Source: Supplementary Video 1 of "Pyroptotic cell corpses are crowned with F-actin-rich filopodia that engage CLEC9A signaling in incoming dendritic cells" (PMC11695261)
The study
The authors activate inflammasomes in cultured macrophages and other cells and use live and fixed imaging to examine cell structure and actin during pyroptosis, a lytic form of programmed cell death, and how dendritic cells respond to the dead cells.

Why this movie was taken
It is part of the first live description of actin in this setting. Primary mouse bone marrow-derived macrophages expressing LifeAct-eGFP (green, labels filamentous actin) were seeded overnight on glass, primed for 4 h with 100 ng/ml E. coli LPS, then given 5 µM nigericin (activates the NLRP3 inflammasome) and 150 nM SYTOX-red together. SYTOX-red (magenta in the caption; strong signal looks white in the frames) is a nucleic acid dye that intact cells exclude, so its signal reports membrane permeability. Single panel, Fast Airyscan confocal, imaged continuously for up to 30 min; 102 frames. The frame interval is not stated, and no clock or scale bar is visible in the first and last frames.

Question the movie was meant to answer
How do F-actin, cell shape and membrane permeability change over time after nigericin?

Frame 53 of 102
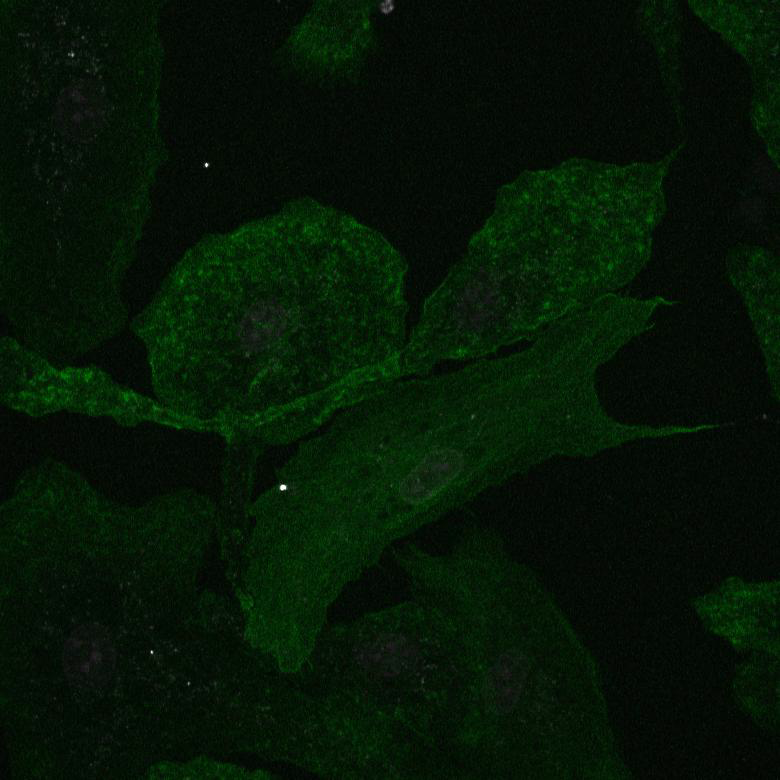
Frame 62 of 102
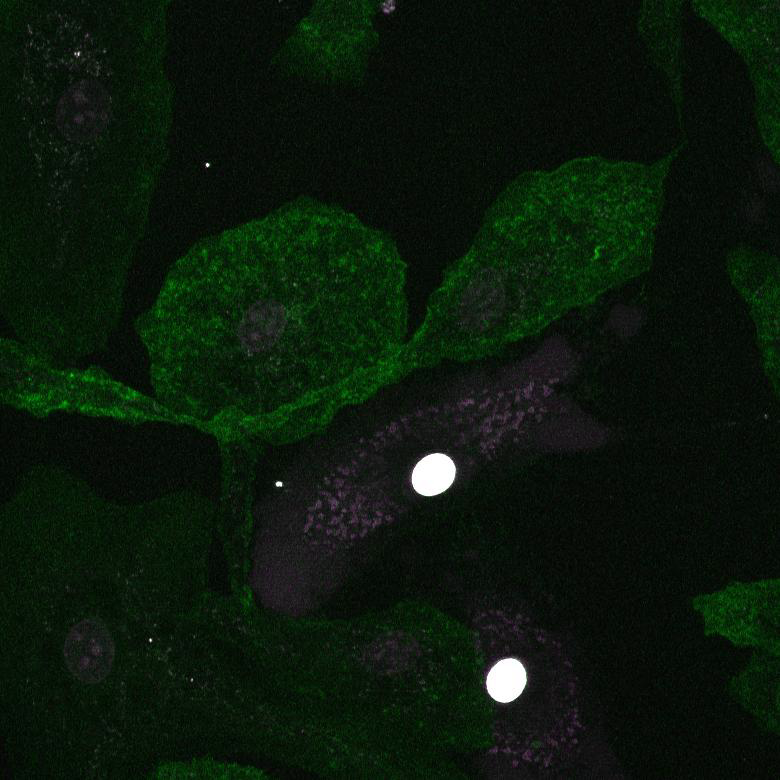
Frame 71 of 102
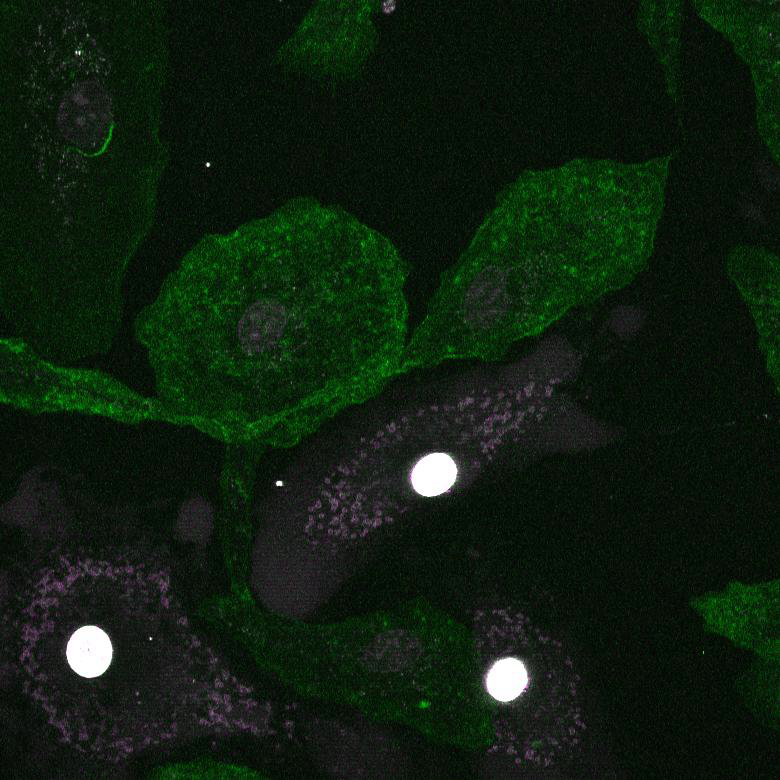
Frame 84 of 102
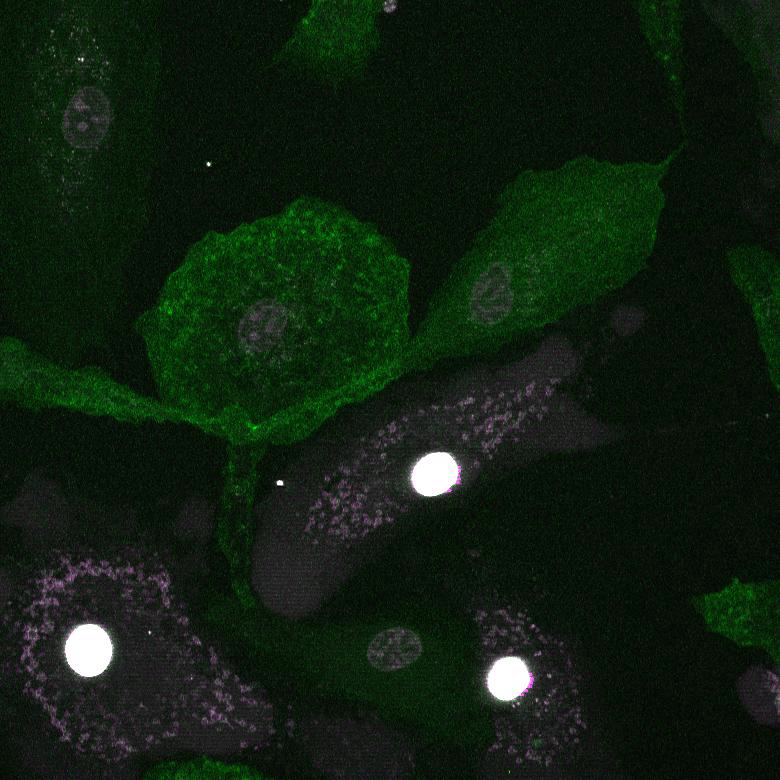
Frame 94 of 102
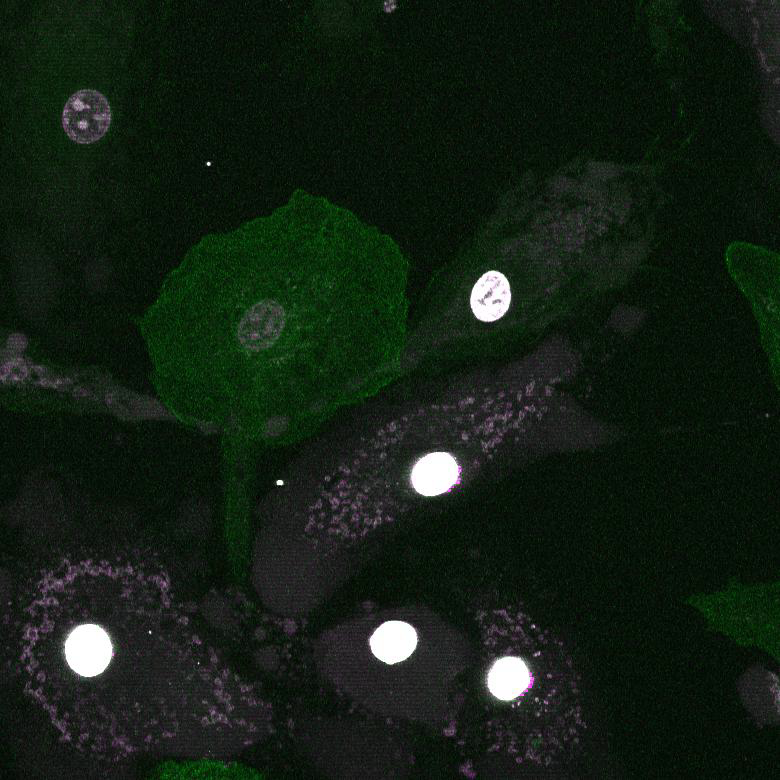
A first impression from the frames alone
Abrupt loss of F-actin clusters while the reporter is still inside. Frames: in four cells at different times, coarse LifeAct puncta give way within a few frames to smooth, diffuse signal with the outline preserved and nuclear SYTOX weak. Lysis then follows in each. Neighbours stay crisp, which argues against defocus. Inference: actin disassembly or relocation is an early switch rather than a result of reporter leakage. Calcium entry, ATP loss or nigericin's ion exchange could each trigger it. The lag to lysis looks shorter in the round cell than in the elongated one, so the switch may not start a fixed timer.

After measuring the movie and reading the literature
Dying macrophages lose actin clusters before bursting
In one movie, all five macrophages bright enough to score (of eight examined) abruptly lost their clustered actin-reporter pattern about three to six minutes before bursting; the cause was not tested.

What could not be tested comes first: no file images calcium, ATP or ions together with LifeAct, there is no LifeAct movie of gasdermin-deficient or unstimulated cells, and there is no soluble-GFP control. The cause is therefore inference.

What is seen is solid in this one movie. In 5 of 5 scorable macrophages (8 outlined, 3 too dim), including all four named, coarse LifeAct clusters dissolve within a few frames into a smooth haze while the outline stays put. Texture fell 31-58%, with steps at frames 44, 76, 81, 84 and 91. In 4 of 5, total LifeAct changed by no more than 3% across the step and dropped 5-13 frames later, before or with the SYTOX flood. The drops are 2.9-5.8 times any earlier fluctuation in the same cell, and scorable unswitched neighbours stayed crisp. The round cell is weaker: total reporter fell 11-18% almost together with texture, and no such neighbour remained. In 2 of 4 nuclei SYTOX also began climbing faster just after the step, so slight permeability at the switch is possible.

Stamps in Extended Data Fig. 1a imply about 23.7 s per frame (inference). The lag to nuclear SYTOX half-maximum was 7-15 frames, or about 3-6 min, so no fixed timer is evident, on five cells.

LifeAct beside the nucleus rose relative to cytoplasm further out at the switch in 4 of 4 nuclei, reaching 1.11-1.26. Earlier drift was up to about 0.2, so the round cell's rise is modest, and a thick cell centre could contribute. Peripheral loss with perinuclear gain resembles the calcium-mediated actin reset, and the source paper shows gasdermin-dependent calcium rise before rupture. Yet the known reset reverses within two minutes and this does not.

Replication is thin. In Video 2, without nigericin, 1 of 3 lysing cells shows early texture loss clearly; two lose it about when LifeAct leaks, and one cell smooths slowly without lysing. Video 3 membrane ruffles flatten before filopodia; Video 4 shows no parallel.

The paper partly contains this: ruffling ceases before filopodia, and its 18:59 panel shows the same cell already smooth, without comment. In the passages and figures read, and in six searches, I found no account of the cluster loss, its lag or the ring. Fig. 1 and Extended Data Fig. 5 were not opened. Verdict: observation confirmed, mechanism open, a plausible new setting for a known kind of response.

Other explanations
1. Ruffling and actin turnover simply stop, and freed reporter fills the volume without new perinuclear filaments (about 0.3). For: the paper says cells cease ruffling; Video 3 shows it; thickness could make the ring. Against: a thin ring in the elongated cell at 49-52 that partly fades. Calcium could also drive this.
2. ATP loss, potassium loss or nigericin's proton exchange (about 0.13). For: all expected with nigericin. Against: asynchronous switches from 44 to 91 in one dish; one nigericin-free cell. Untested.
3. Calpain or swelling detaches actin (about 0.05 alone). Untested; outlines barely move before filopodia.
4. Defocus, bleaching or scaling (below 0.02 for four cells; less well controlled for the round cell). A gain-like rise near frames 57-65 affects several cells but does not coincide with the switches.
5. Reporter leakage (below 0.05 in four cells, about 0.25 contribution in the round cell).
These are not fully exclusive.

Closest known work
PMC5140269 (opened by passages) is the nearest: calcium entry causes fast cortical F-actin loss and INF2-driven perinuclear/ER actin gain in many LifeAct cell types. Same: peripheral loss paired with perinuclear gain. Differs: sublethal, reverses within 2 min, no inflammasome reported in passages read. Left as new: the pre-lytic pattern loss, its 3-6 min variable lag and the perinuclear rise in nigericin-treated macrophages, without proof of the same mechanism.
PMC11695261 (source, opened): ruffling stops, calcium enters through GSDMD, filopodia form; cluster loss not described in what I read.
PMC9558009 (abstract opening only): NMDA or ischemia depolymerises spine F-actin and builds filaments in shaft and soma through INF2.
PMC6669444 (abstract opening only): perfringolysin O pores reorganise actomyosin and ER.
PMC13345548 (abstract opening only): calcium-calpain-ALIX links GSDMD pores to terminal damage.

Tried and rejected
Defocus, bleaching and splicing (no frame-wide jump at switches). Video 4 as an F-actin test (membrane marker). SiR-actin in Video 6 as a pre-lytic test. Texture scoring in three dim cells and Video 2's centre cell. Video 2 mean LifeAct as evidence of retention (movie-wide rise, suspect background box). Automatic SYTOX change-points as proof of zero permeability (two nuclei show an earlier slope rise). The ring as proof of filaments (thickness, drift, compressed colour).

